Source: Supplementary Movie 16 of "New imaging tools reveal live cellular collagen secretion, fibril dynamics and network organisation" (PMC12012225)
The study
The authors tag the type I collagen chain Col1α2 with the bright fluorescent protein mNeonGreen (mNG-Col1α2), express it in cultured human cells, and film its transport inside cells and the collagen fibrils deposited outside them.

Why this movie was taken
It is one of a set of long live recordings of extracellular collagen. Saos-2 osteosarcoma cells, which also make their own type I collagen, were transfected with mNG-Col1α2, given ascorbic acid to support deposition and grown on fibronectin-coated glass. Single panel, one channel, spinning disk confocal with a 100x lens. Contrast is inverted: darker means more mNG-Col1α2 signal; unlabelled collagen and cell outlines are not marked. One image every 5 min (12 per hour); 81 frames in the file. No clock or scale bar is visible in the first and last frames.

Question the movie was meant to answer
How do deposited collagen fibrils behave and become arranged over time, and how is the tagged collagen signal distributed along them?

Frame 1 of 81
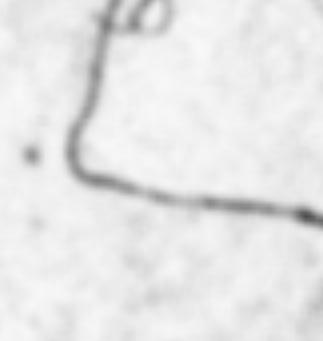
A collagen fibril, already assembled outside the cells, lies bent through a sharp but smooth elbow, and the experiment asks whether such fibrils stay put or are moved and rearranged. Osteoblast-like Saos-2 cells build type I procollagen from two α1 chains and one α2 chain. Ascorbate supports the prolyl hydroxylation that stabilises the triple helix. In other work, secreted procollagen loses its propeptides and assembles into fibrils, often with help from fibronectin and integrins, through which the actomyosin cortex can pull on matrix.

Here mNG-Col1α2 marks one long fibril or unresolved thin bundle; its true width is probably below what light microscopy resolves. Tagged collagen is unevenly distributed: one arm has paler gaps between denser stretches and a very dense segment at its far end. This could reflect mixing with the cells' untagged collagen, varying thickness, overlap or slight departures from focus. Beside the other arm, thinner strands curl into a loop and meet the main fibril, so they may be crossing or joined. The elbow suggests that the fibril is flexible and is held or was pulled by something unlabelled, perhaps a cell or a fibronectin attachment, but one frame cannot show force. An isolated punctum nearby could be a secreted aggregate, a fibril fragment or an intracellular carrier.

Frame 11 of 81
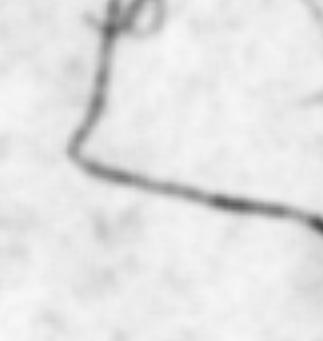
The fibril behaves as a flexible cable having its slack taken up: its rounded elbow tightens into a corner and the patchy arm straightens, mostly within the first 10 minutes. The corner barely moves, so something unlabelled probably holds it, perhaps a fibronectin-integrin attachment. Two dense mNG-Col1α2 stretches shift slightly away from the elbow by similar amounts. Their nearly constant spacing suggests the fibril is being pulled along more than stretched. Actomyosin traction from an unseen cell could do this, though relaxation of a bent fibril or sample movement might contribute. The arm later bows gently near its far end, so tension is probably not steady.

At the other arm, the loop now lies closer to the main fibril and a short spur shows on the opposite side, consistent with strands crossing there. Puncta come and go between sampled frames, so the first was probably a mobile carrier or drifting aggregate, not fixed matrix. Some pale gaps on the patchy arm also changed, pointing partly to focus or overlap.

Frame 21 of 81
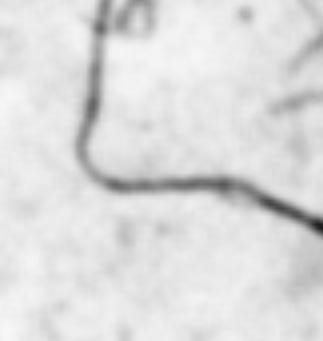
The fibril's tension has changed direction: its tight corner relaxes into a broad curve while the middle of the patchy arm is displaced toward the inside of the elbow, making a second bend near a dense stretch. Most of this happens over about 20 minutes, then slows. The visible path between the strand crossing and the far dense segment stays about the same length, and the dense mNG-Col1α2 stretches keep their approximate spacing, so the fibril is mainly bending, not stretching. An unseen cell pulling sideways could explain this, as could loss of tension. The earlier inferred anchor at the corner now seems yielding at best.

Beneath the new bend, a faint strand takes a shorter path, suggesting that a thin bundle is partly splaying, though it could be a separate strand crossing. Two other strands reach into the space inside the elbow. The end of the first advances in small, uneven steps from frame 11; the second appears at frame 20 and is clearly longer at frame 21. Such advancing ends are what fibril extension would look like, but moving or tilting into focus could mimic it.

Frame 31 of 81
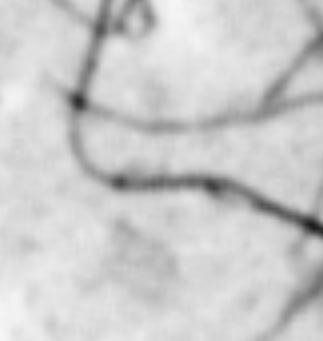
The main fibril is becoming part of a network as another fibril probably extends toward it. The two strands inside the elbow meet in a V at frame 23, where the first already carried a dense mNG-Col1α2 spot near its end. From the V a faint strand then advances from frame 26, by about three apparent fibril widths per 5 minutes, reaches the arm by frame 29 and continues beyond it at frame 31. The part behind the tip stays in view, so directional extension is the simplest reading, although a fibril settling progressively into focus would look similar.

The loop-side arm buckles inward (frames 23 to 26), then straightens outward by frame 28, so load on it is still reversing. It moved before visible contact, so the crossing strand is not clearly what moved it.

The arm already had a denser stretch near the future crossing, at its buckle. After contact, a compact spot forms there within 10 minutes. Overlap of the two strands explains much of it, and added or bunched collagen may contribute. A spot also sharpens at the elbow from frame 29, where no second strand is visible, so visible overlap cannot explain that one.

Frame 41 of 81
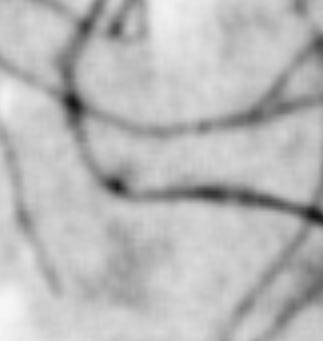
The fibril is buckled and pulled straight again within about 20 minutes, and the crossing behaves as a sliding contact. After little change to frame 34, the elbow is driven toward the crossing and is already folded into a tight hook at frame 35. The hook opens at frame 36, the stretch below the crossing fades out at frame 37, probably by leaving focus, and by frame 38 the elbow has swung back while the fibril beyond the crossing bows outward. Meanwhile the contact point travels back and forth by up to about two apparent fibril widths, almost exactly along the crossing strand, whose course and V junction hardly move. The two therefore stay in contact or overlap but are not pinned at one point. So rapid a reversal suggests pushing and pulling by an unseen cell rather than passive relaxation.

The patchy arm then flattens, largely losing its second bend. A paler core briefly separates two edges at frame 39, supporting a bundle of strands.

Outside the elbow, a new strand lengthens from frame 38 to 41 by two to three apparent widths per 5 minutes while a dense spot behind its tip stays put, favouring extension over sliding. A strand at the far dense segment instead becomes visible over a long length within 5 minutes (frame 39), favouring entry into focus.

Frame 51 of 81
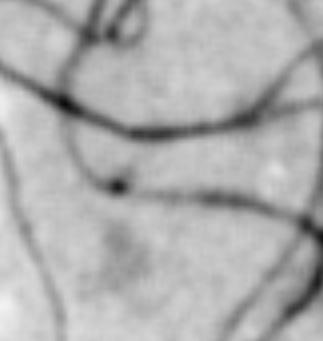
The network enters a quieter phase: over about 50 minutes the main fibril keeps its shape, so the strong pushing and pulling has eased or come into balance. The elbow spot stays almost still and remains about twice as dense as the fibril beside it, although no clearly resolved strand crosses there. It is therefore a lasting local concentration of mNG-Col1α2, from bunching, folding, a strand seen end-on or added collagen.

The crossing strand, faint at first, strengthens along its length from frame 43 to about twice its earlier density and is now the denser one, while the main fibril between crossing and elbow pales. The crossing spot enlarges and elongates along the crossing strand. Such opposite changes argue against bleaching alone; the strands may have shifted in height, but bundling or added tagged collagen could explain the crossing strand's gain.

The patchy arm appears interrupted at frame 46 but is continuous by frame 48 with its ends still in place, so a brief departure from focus is likelier than breakage and repair. Beyond the far dense segment, another strand becomes dense and curved. The strand outside the elbow completes its steady lengthening by frame 43, with the dense spot along it still in place, which again favours extension.

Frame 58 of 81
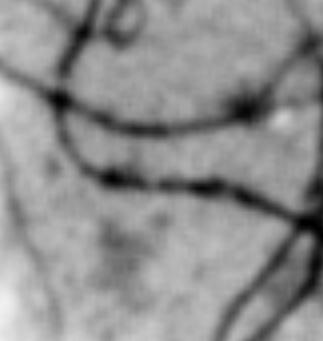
The network holds its layout for 35 minutes while the balance of mNG-Col1α2 signal between strands partly tips back. The main fibril regains density between crossing and elbow within the first 10 minutes, and more gradually along the patchy and loop-side arms, with the patchy arm densest at frame 58. The crossing strand stays dense until frame 57, then drops somewhat in the last 5 minutes, mainly on its outer side, but remains denser than before it strengthened. Part of the change is therefore probably height relative to the focal plane, while a lasting gain in tagged collagen on the crossing strand is still possible. The surroundings darken too, but one cell-free-looking patch beyond the outer strand stays pale, so the darkening is at least partly diffuse label building up, not only a display change; absolute intensity is a poor guide to deposition.

The V junction changes more locally: it thickens into a wedge by frame 56, then becomes a compact, fuzzy dense spot by frame 58 as one branch nearly disappears. That branch may have tilted out of focus while strands bunched at the junction; an arriving aggregate is also possible, but breakage is not shown.

The patchy arm becomes more beaded and shifts slightly toward the crossing strand, while its far junction stays nearly fixed, suggesting gentle bending. Isolated puncta remain transient.

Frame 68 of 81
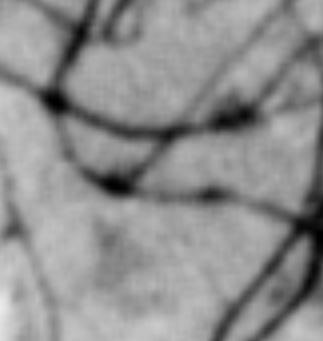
The network gains a bridge: a strand now runs from the elbow spot, across the crossing strand and beyond, linking two fibrils that had no visible direct connection here. It is absent at frame 62, shows at its far end at frame 63, and its tip comes nearer over frames 64 to 66, passes the crossing strand by frame 67 and reaches the elbow by frame 68. This stepwise, one-way advance over about 25 minutes resembles a fibril extending along its own line, though a straight fibril tilting progressively into focus would look similar. Its straight path suggests tension, but does not prove it.

Its tip arrives at the elbow spot, which formed there about three hours earlier. A dense mNG-Col1α2 spot therefore marked this meeting place long before a visible strand reached it; whether the spot attracted or anchored the strand, or was an earlier strand seen end-on, cannot be told. The spot enlarges around the time of contact.

The patchy arm pales while keeping a dense mNG-Col1α2 stretch and its far junction, and its middle shifts away from the crossing strand from frame 63, probably through bending and tilting.

The V branch that nearly vanished is distinct again by frames 60 to 63, while the junction spot shrinks and then thickens, so it had not broken, and its fuzzy density is not lasting accumulation.

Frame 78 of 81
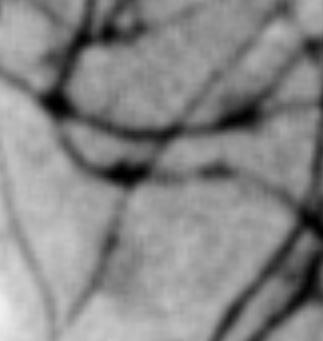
The network gains a link on the outer side of the elbow, and the main fibril is drawn inward. Nothing is visible there at frame 68; a short stub leaves the elbow spot at frame 69, is longer by frame 70 and bends at a denser mNG-Col1α2 spot. Its end then stalls until frame 76 and advances again, reaching farther toward the neighbouring outer strand by frame 78 as the strand straightens. It roughly continues the bridge's line and starts just after the bridge reached the elbow, so one fibril is probably extending through the elbow, in steps; entry into focus could contribute to its rapid first appearance.

The elbow spot shifts slightly toward the crossing strand, mostly by frame 70, then holds, suggesting a pull along the bridge. It also spreads along the fibril. The patchy arm wavers, then bows inward between frames 76 and 78 while its far junction moves little, so bending again dominates over stretching.

A faint strand meets the loop beside the other arm from about frame 70, on the side away from the main fibril. The loop then condenses into dense spots close to the main fibril by frame 75, perhaps because strands now overlap there, or through folding or tilting; attachment is unproven. It has partly reopened by frame 78.

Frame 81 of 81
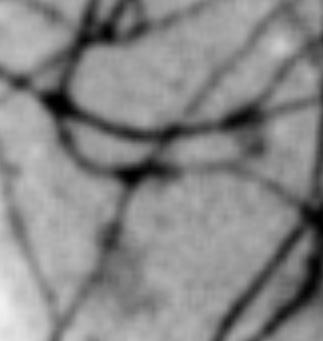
The patchy arm is plucked toward the V junction and then partly released, all within 15 minutes. Its dense mNG-Col1α2 stretch moves inward by frame 79, narrows to a peak with a faint link toward the junction at frame 80, and is gone from the arm at frame 81, where a separate spot lies between the two. The arm stays continuous, but paler and smoother. A side strand or aggregate may have been pulled off by an unseen cell, though focus change or a new spot could mimic this. Dense stretches are thus not always fixed marks on a fibril; this one may have been only loosely attached.

The outer link visibly meets the neighbouring strand from frame 79 and stays there, completing its outward advance. Another strand extends from the main fibril beside the loop, is partway out at frame 79 and reaches the crossing strand by frames 80 to 81, where a dense spot marks the meeting point. It roughly continues the line of the faint strand that had met the loop, so it may be the same fibril passing through. The loop closes up and reopens, so its condensation was not lasting.

Over the movie, persistent fibrils bend and slide against one another while other strands probably extend and cross them, often at places already rich in mNG-Col1α2. One focal plane cannot fully separate extension from entry into focus.

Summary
Saos-2 cells secrete type I procollagen, which in other work assembles outside cells into fibrils that integrins and fibronectin couple to actomyosin. Here an already assembled mNG-Col1α2 fibril behaves as a flexible cable and ends as part of a network of crossing strands. It first tightens at its elbow (0–50 min), then relaxes and bends along its patchy arm (by 100 min). A strand advances tip-first to cross it (125–145 min). The elbow then folds into a hook and swings back within about 20 minutes (165–185 min), sliding along the crossing strand. An outer strand lengthens steadily (185–210 min). Motion eases from 200 to 285 min, though signal shifts between strands. A bridge advances to the elbow spot (310–335 min), and an outer link then leaves it and reaches a neighbouring strand by 390 min. Finally, part of the patchy arm is plucked inward and partly released (385–400 min). Unseen cells probably supply the force, as inferred for fibrils repeatedly deformed and straightened in bone-cell cultures (PMC6759523), but no cell is marked here. Several new strands probably extended into view, as the authors' description of the matching movie also says; some others more likely moved into focus.

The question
Largely answered. Deposited fibrils persist for 6 h 40 min yet bend, straighten and slide against one another (frames 1, 11, 21, 35 and 38). A single elbow becomes a mesh as strands lengthen in one direction and cross (frames 26–31, 38–43, 63–68 and 69–79). mNG-Col1α2 is uneven throughout, and its maxima collect at crossings. Some appear before any visible crossing: the elbow spot stands out from frame 29, about three hours before the bridge arrives, and the arm has a denser stretch near the first crossing before contact. The crossing and elbow spots then persist and enlarge. Other dense patches change reversibly (V junction, frames 56–63) or move off the arm (frames 79–81). One focal plane, unlabelled native collagen and rising diffuse label limit how far new deposition, overlap and height changes can be separated. Visible contact does not prove bonding.

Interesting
1. Dense spots can mark a meeting place before the strand arrives (elbow spot from frame 29, bridge at frame 68). They could be docking or growth sites, folded slack, or strands seen end-on. Sure of the order, unsure of the cause. Test: fast z-stacks, with fibronectin and integrins labelled, and photoconverted spots to see whether new collagen is added there.

2. The crossing is a sliding contact. During the hook and its reversal (frames 34–38) it travels up to about two apparent fibril widths back and forth along a nearly stationary strand, so cells seem to push and pull the fibril without a fixed bond there. Fairly sure of the sliding, unsure of the force. Test: co-image actin and membrane, inhibit myosin II with blebbistatin and wash it out, and cut one strand by laser.

3. Strand tips advance by two to three apparent widths per 5 minutes, with the part behind remaining in view. If an apparent width is near the light-microscope limit, this is far faster than the roughly 0.5 µm per hour of cell-free tip growth (PMC2887488), so cells may speed assembly, lay down preformed collagen or draw a fibril into view. Moderately sure that some strands extend. Test: pulse-chase with two colours of tagged collagen; new colour only at the tip would show growth.

